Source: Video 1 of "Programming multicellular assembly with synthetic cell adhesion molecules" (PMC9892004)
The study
The authors build receptors by joining an extracellular binding domain to the transmembrane and intracellular parts of a natural adhesion molecule. They express them in L929 mouse fibroblasts, which have little adhesion of their own, and image how the cells behave together.

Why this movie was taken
It tests different antibody–antigen pairs as the extracellular part, all with the ICAM-1 intracellular domain. Two panels are labelled. A (left): HA synCAM cells (orange) mixed with anti-HA synCAM cells (blue). B (right): EGFR synCAM cells (orange) mixed with anti-EGFR synCAM cells (blue). According to the methods, orange should be cytosolic mCherry and blue cytosolic BFP; the colours mark whole cells, not the receptors. Views are confocal maximum projections (probably 20x) of a 3D nonadherent well. The label says each frame is 1 h, but the file repeats images, so a file frame is not always a new time point. No clock or scale bar is visible in the frames seen. Other pairs may appear in frames not checked.

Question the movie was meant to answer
When cells with matching receptor halves are mixed, how do their positions, grouping and colour arrangement change over time, if at all, and do the two pairs differ?

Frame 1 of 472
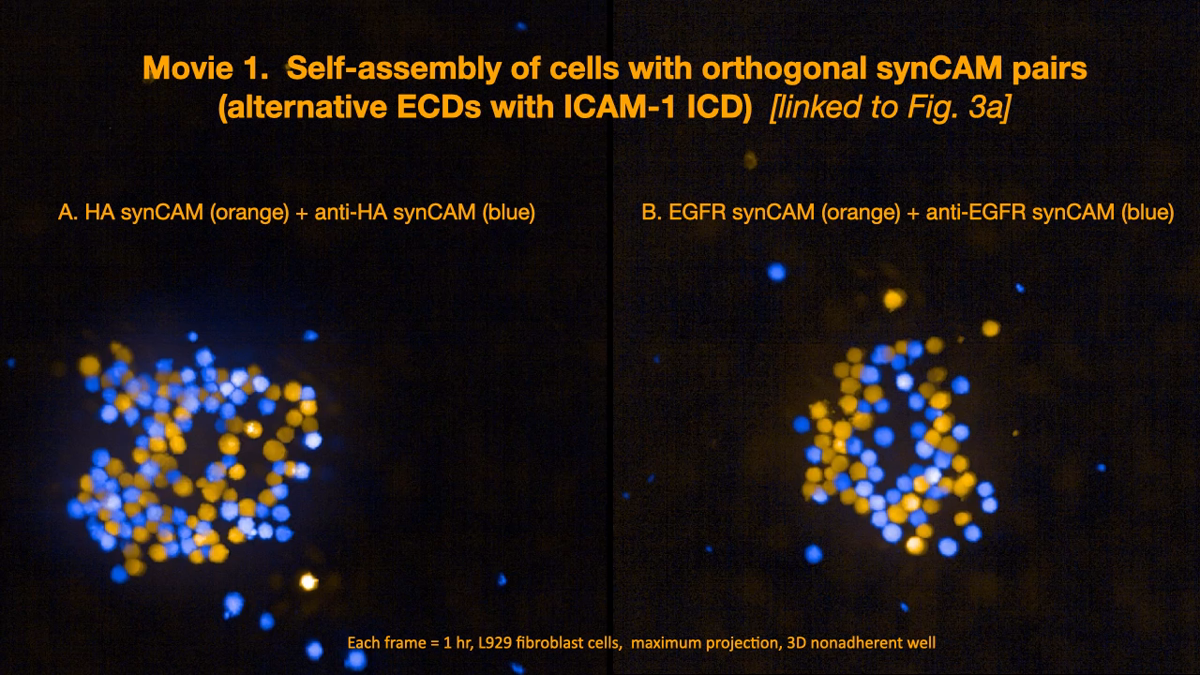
Two populations of L929 fibroblasts, which make little adhesion of their own, have been given complementary halves of a synthetic bond. One displays an antigen (HA or EGFR) and carries cytosolic mCherry; its partner displays the matching antibody domain and carries cytosolic BFP. Because antigen binds antibody, the strong bonds should form between unlike cells. Inside, both halves carry the ICAM-1 tail, and natural ICAM-1 is known to couple to cortical actin through ERM-family adaptors, so binding could be turned into a spreading, tension-bearing contact. The experiment asks whether this pairing alone can organise cells, and whether exchanging the binding domain changes the outcome.

At the start, both mixtures are loose collections rather than tissues. The cells are round and individually distinct, with open gaps between them, so few have flattened against a neighbour. mCherry and BFP cells are already interspersed, which probably reflects mixing at seeding more than sorting by the receptors. Some cells touch or form short chains, but settling in the nonadherent well could also bring them together, and a projection can make cells at different depths appear joined. The HA group contains more cells than the EGFR group, so their final sizes won't directly compare adhesion strength.

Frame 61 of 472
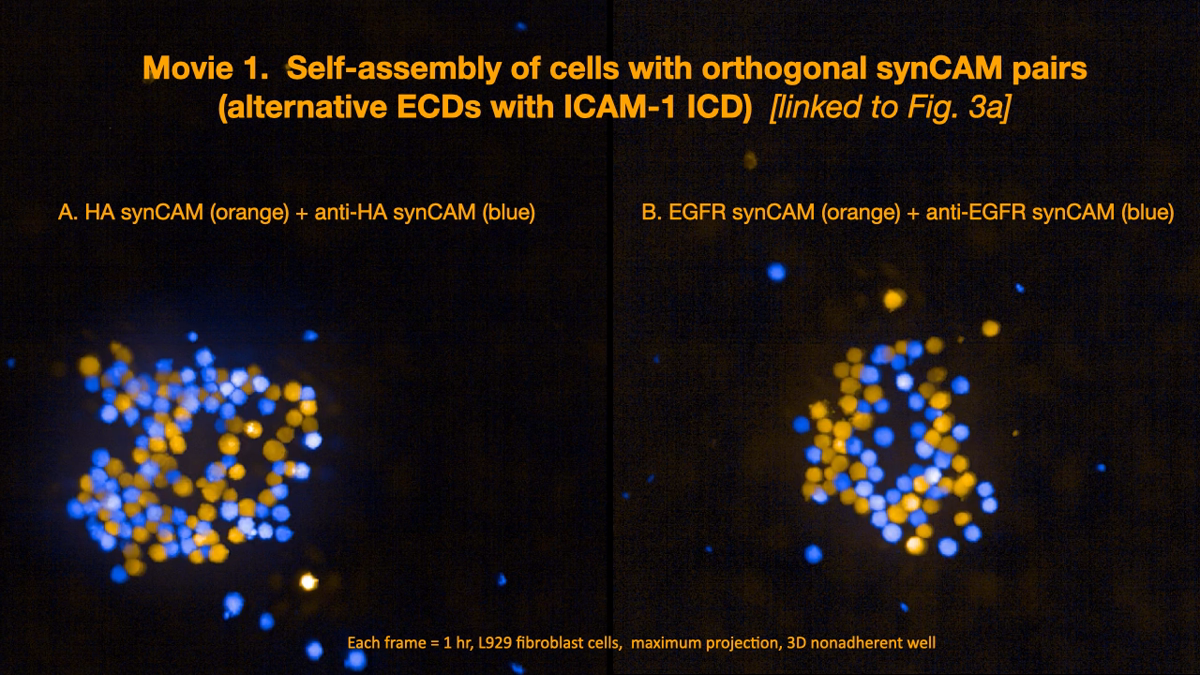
Neither mixture has visibly changed: every HA, anti-HA, EGFR and anti-EGFR cell keeps its place, outline and brightness, including the stragglers outside the groups. Live, unattached fibroblasts would be expected to jostle, bleb or drift within an hour, so such complete stillness most likely means the file is holding its first time point, not that the receptors have locked the cells in place. These frames therefore say nothing yet about how fast the bonds form or whether the two pairs differ, and the loose, intermixed arrangement remains the baseline for judging later compaction.

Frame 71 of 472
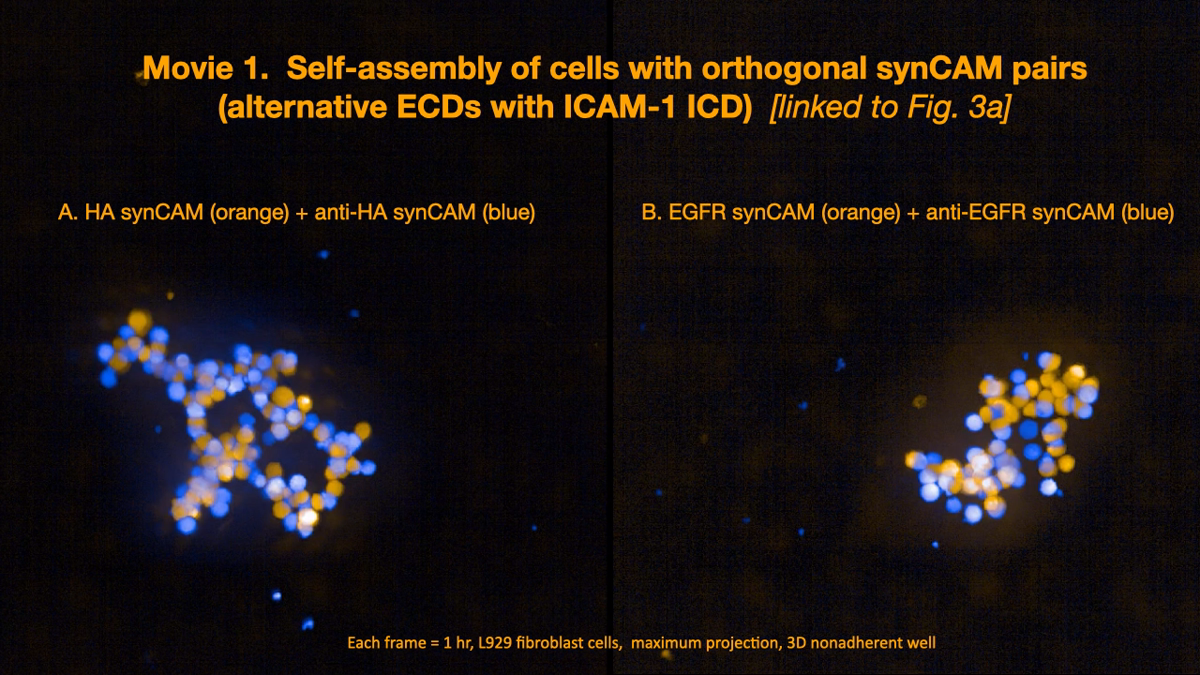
Both mixtures are now linking into connected aggregates, the first real change in the movie. The HA and anti-HA cells have drawn into a branching network of strands around cell-free gaps, while the EGFR and anti-EGFR cells have gathered into two dense lobes joined by a looser bridge. Most of the intact single cells that lay outside the groups are no longer there; they were probably captured, though some may have drifted away.

mCherry and BFP cells stay interspersed and often touch, as expected if antigen–antibody bonds hold unlike neighbours together. Their signals overlap more because cells are stacking in depth, which need not mean fusion. The open strands suggest that bonds catch cells where they meet, faster than the cells can rearrange. Most cells are still round, so cortical tension probably still resists contact spreading. Without a receptor-free control, settling could contribute, and unequal cell numbers could explain the difference between pairs.

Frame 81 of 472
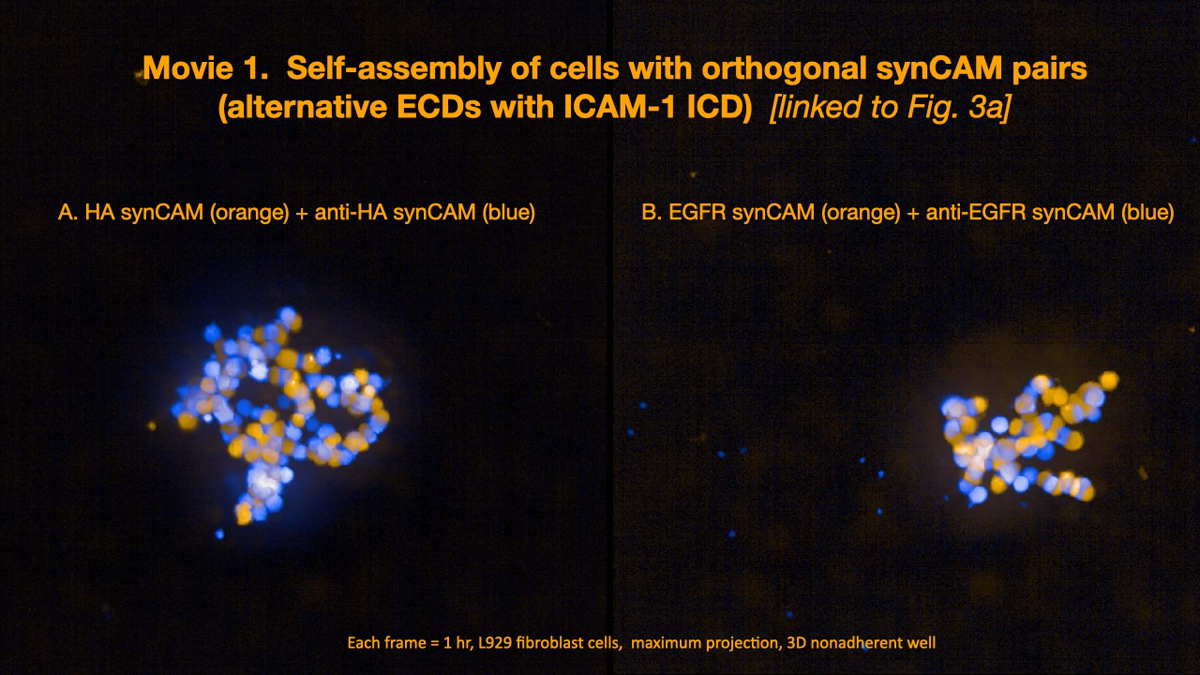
The HA/anti-HA network is drawing inward while staying connected, so the bonds seem to hold as its strands bend and fold. It has lost its long outlying arm, probably folded back into the main mass, its remaining gaps are smaller, and the outline enclosing it has shrunk by more than a quarter. The EGFR/anti-EGFR cluster refolds without shrinking: its two lobes become a branched cluster, slightly shorter but broader, with a few arms still sticking out, and it spans as much area as before. Individual cells can't be followed across this step, so some links may have broken and re-formed.

Along the thin HA loop, mCherry and BFP cells often alternate, as expected if each cell is held mainly by unlike neighbours. Each new contact probably brings more receptors together, and cortical actin activity could then pull strands closer, though sinking toward the bottom of the well could do the same. Most cells remain round and the gaps persist, so linking is still well ahead of compaction. Both pairs form connected, foldable networks, but only the HA/anti-HA one is clearly contracting in this step.

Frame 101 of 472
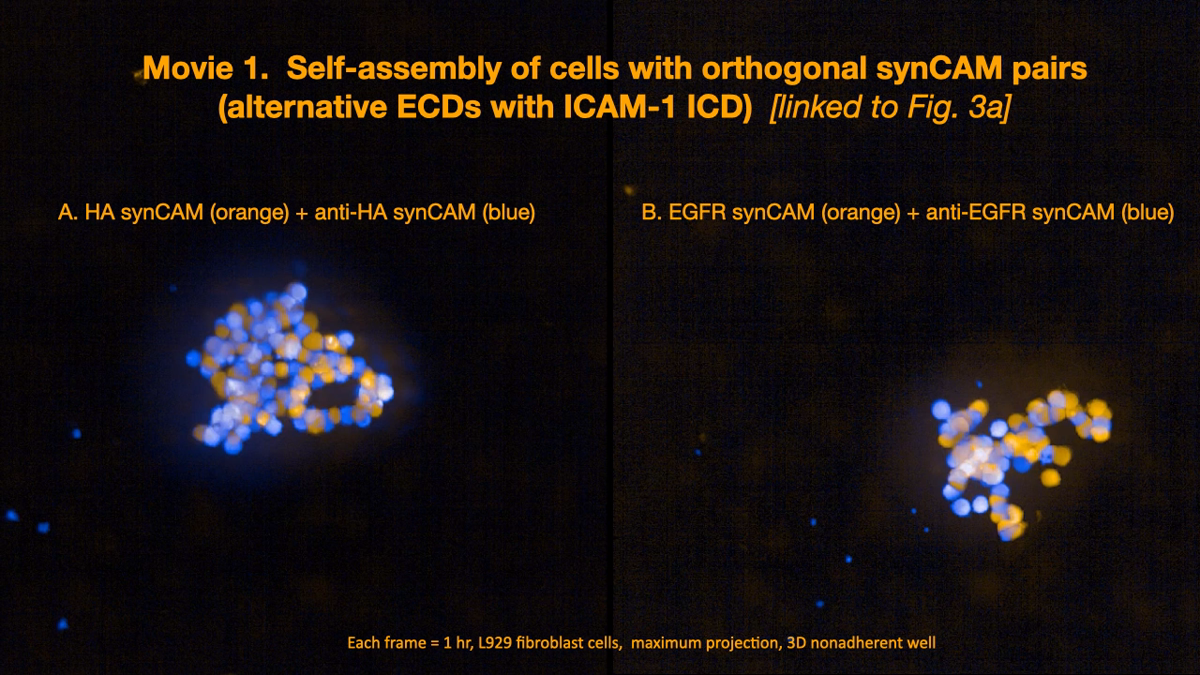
The HA/anti-HA aggregate is now compacting from its thicker side, where strands have come together and closed the gap between them. Its lower lobe has folded up against the main mass, shortening the whole cluster. Where cells lie several deep, each can touch many unlike partners, so new bonds probably add up and hold every fold in place. The neighbouring loop, only one or two cells wide, stays open: its cells probably have few free partners within reach, and closing it would require the chain to buckle or its cells to trade neighbours.

The EGFR/anti-EGFR cluster stays connected but has still not become clearly smaller. Its arms swing and re-form around a dense core, as if the contacts act like hinges. The gap between the pairs is therefore widening, though fewer cells, and so fewer chances for arms to meet, could explain this as well as weaker binding. Cells in both remain round and mixed, so the shrinkage probably comes from folding and packing more than from contact spreading.

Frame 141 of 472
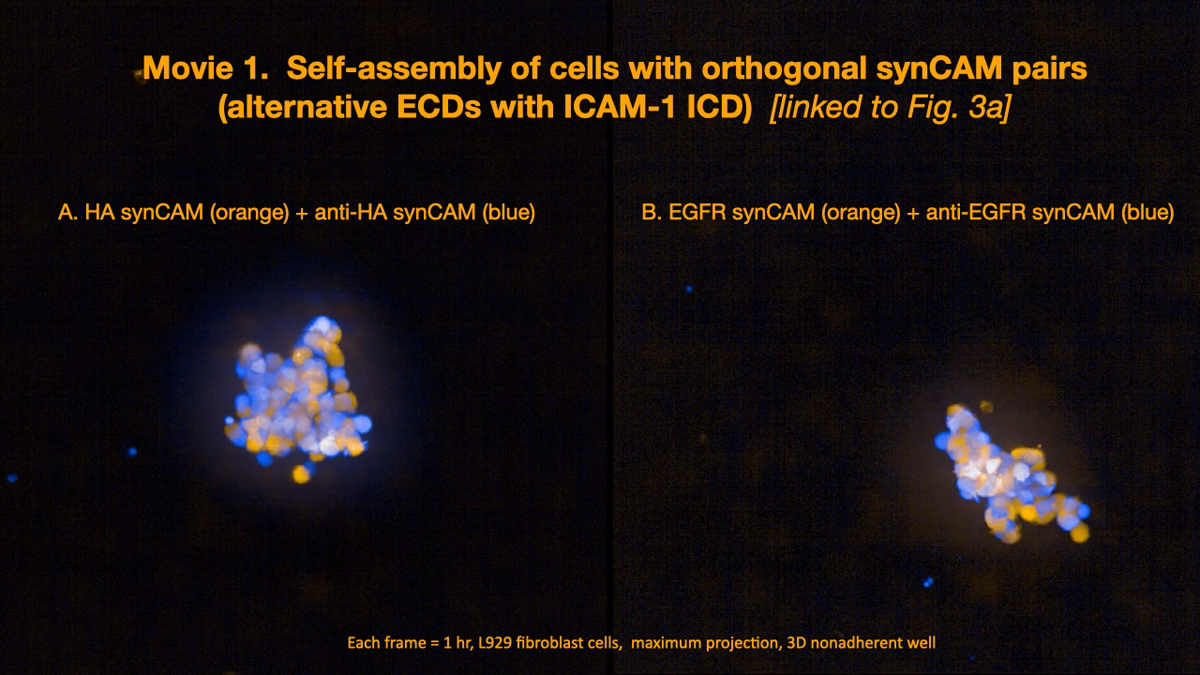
The HA/anti-HA aggregate has moved from an open, branched structure to a nearly solid mass. Its thin loop first swung and narrowed, then folded into the main mass, leaving no clear gap. The chain therefore could buckle, and once its cells reached the multilayered body they probably gained new unlike partners that held the fold shut. After that the shape changed more slowly: blunt corners and a projecting tower of cells persist, so the cells are not yet rearranging freely enough to round up like a liquid drop.

The EGFR/anti-EGFR cluster first spread its arms into a cross, then folded them against the core into a thick but still long bar with a thin end. It is as long as before but far narrower, and the area it spans is about a third smaller, so its earlier lag looks more like a delay than failed adhesion. Turning in depth could exaggerate the narrowing in projection, but the lost gaps and crowded core favour real packing. mCherry and BFP cells remain intermixed, with no sign of sorting. Many edge cells are still round, so ICAM-1-tail-driven contact spreading remains possible but unproven.

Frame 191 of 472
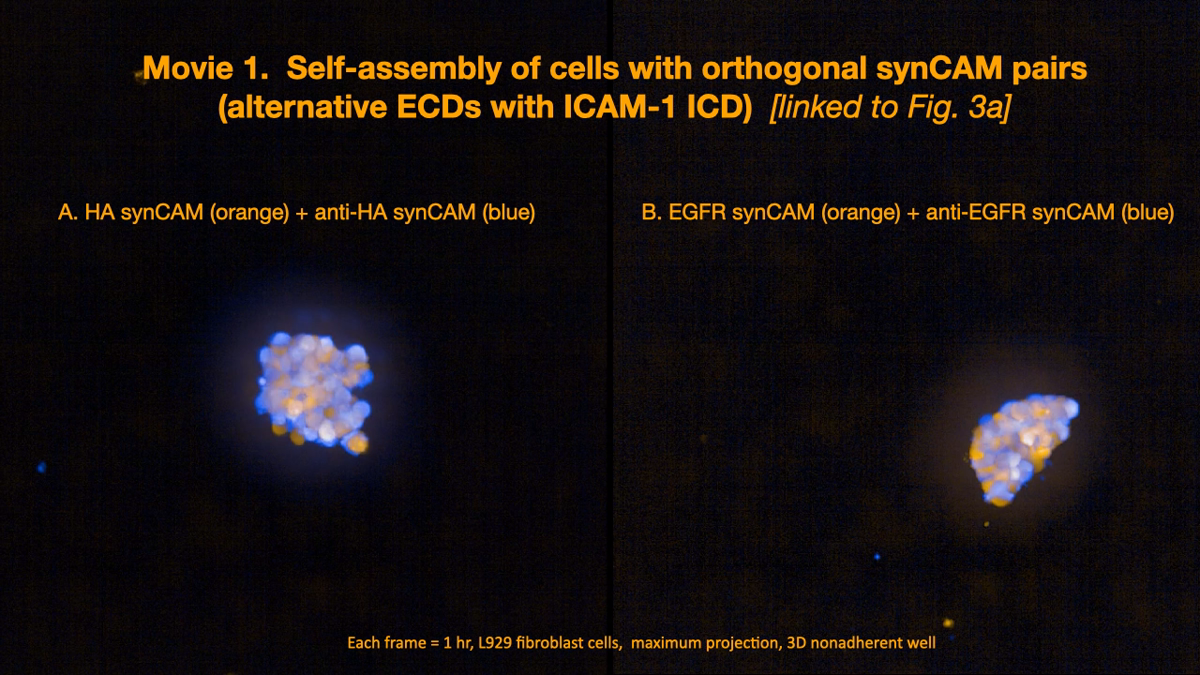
Both aggregates are folding in their last arms and starting to behave like cohesive tissue. The HA/anti-HA mass first held a narrow tower of cells out from its body, then the tower collapsed onto it, leaving a blunt block with a shallow notch. The EGFR/anti-EGFR cluster turned as a connected unit with a thin arm still swinging out, bent into a C, and its ends and side arm then merged into a solid half-moon, cutting its length by more than a quarter.

Large folds came first, followed by slower filling of notches and smoothing of edges. In the EGFR/anti-EGFR cluster especially, rim cells bulge less and their boundaries blur. This is the best hint so far that contacts are widening, probably as ICAM-1 tails engage cortical actin, although stacking in depth also hides boundaries. Corners persist, so rearrangement remains slow. mCherry and BFP cells stay mixed, and the two pairs are converging on the same outcome.

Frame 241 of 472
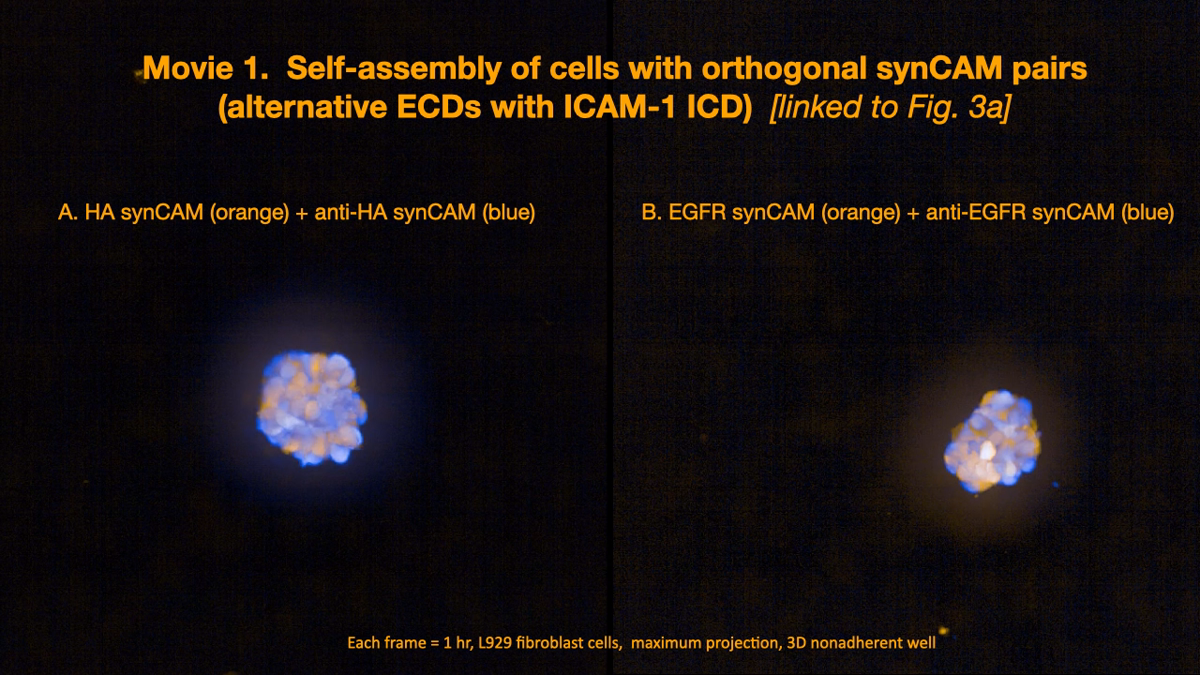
Both aggregates are now rounding up, so their cells can shift position without losing cohesion. The HA/anti-HA mass draws in the mCherry cells that stuck out at its corner and edge. A notch in its side becomes shallower, persists for several hours and closes only in the last step, leaving a blunt, nearly round body. The EGFR/anti-EGFR half-moon turns, loses its pointed ends and shortens into a compact ovoid, though tilting in depth could account for part of this.

Cells at a tip or corner have few partners, so moving inward lets them form more antigen–antibody bonds. Cortical tension at the free surface probably helps pull them in. Corners that lasted for hours do relax here, so rearrangement is slow rather than jammed. Rim cells still bulge, so contact spreading is incomplete. mCherry and BFP cells remain mixed, as expected when the strong bonds join unlike cells. The very bright spot in the EGFR/anti-EGFR mass could be stacked cells, a strongly expressing cell or a condensed, dying one.

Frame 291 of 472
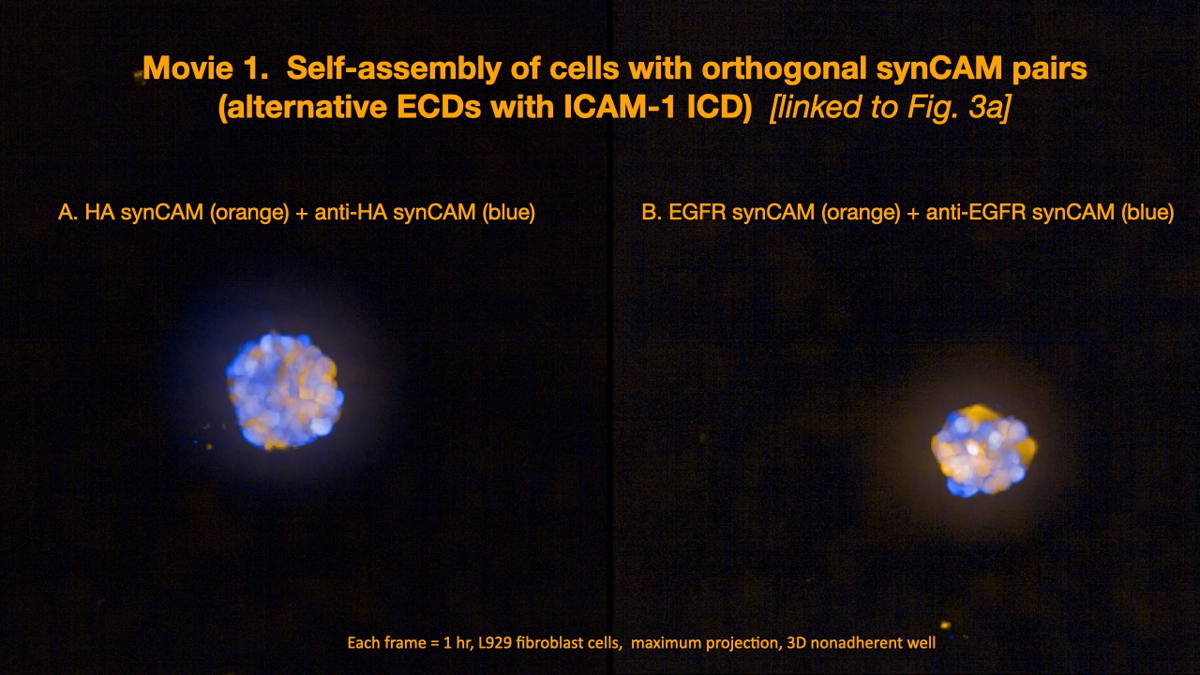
Both aggregates have stopped compacting and are now smoothing into spheroids that stay whole. The HA/anti-HA body gets no smaller. A corner pushes out on one side and relaxes only late. Its mottled pattern of mCherry and BFP cells stays recognisable from hour to hour, then changes almost completely in the final step, more likely because the body rolled in depth than because every cell moved. The EGFR/anti-EGFR ovoid turns as a unit within one step while staying elongated, then shortens to a near-circle as its angular ends fill in. Tilting could explain part of that.

Filling of corners in masses of constant size is what slow, liquid-like relaxation would produce, with surface tension from adhesion and cortical actin reducing exposed membrane. Antigen–antibody bonds may break and re-form as a few cells exchange neighbours, but no exchange can be followed here.

Some mCherry-labelled EGFR cells, rounded bulges at the rim earlier, now form broad, smooth patches, either spread over neighbours or grouped side by side. Elsewhere both labels remain mixed, so this isn't sorting. With both pairs reaching similar forms, the binding domain seems exchangeable, though the shared ICAM-1 tail's contribution isn't tested here.

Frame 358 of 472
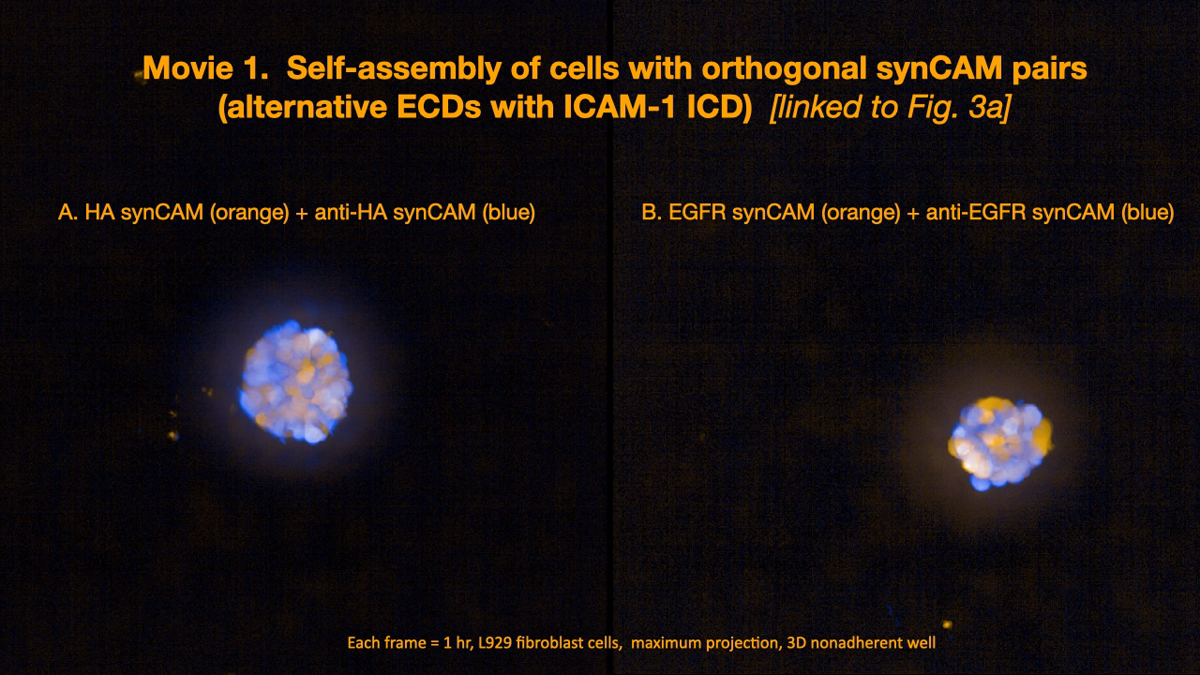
Both aggregates make one more small adjustment early on, as bodies that stay whole and about the same size. The HA/anti-HA body loses a flattened side and shows a different face of mixed cells, probably having turned, while its roundness hardly changes. The EGFR/anti-EGFR body keeps most of its cell pattern and still has a BFP cell bulging from its edge, so rounding is not complete. The broad mCherry-labelled EGFR patches persist at the rim, separated by BFP cells, so they outlast a single step without growing into a sorted layer.

The very bright spot inside the EGFR/anti-EGFR mass disappears, while a bright patch stands out near the rim. That fits changing overlap between stacked cells, though a dying cell that moved is not excluded.

After that single step, every cell in both mixtures stays exactly fixed, so the file is holding its last time point. This stillness is not evidence that the spheroids have reached equilibrium.

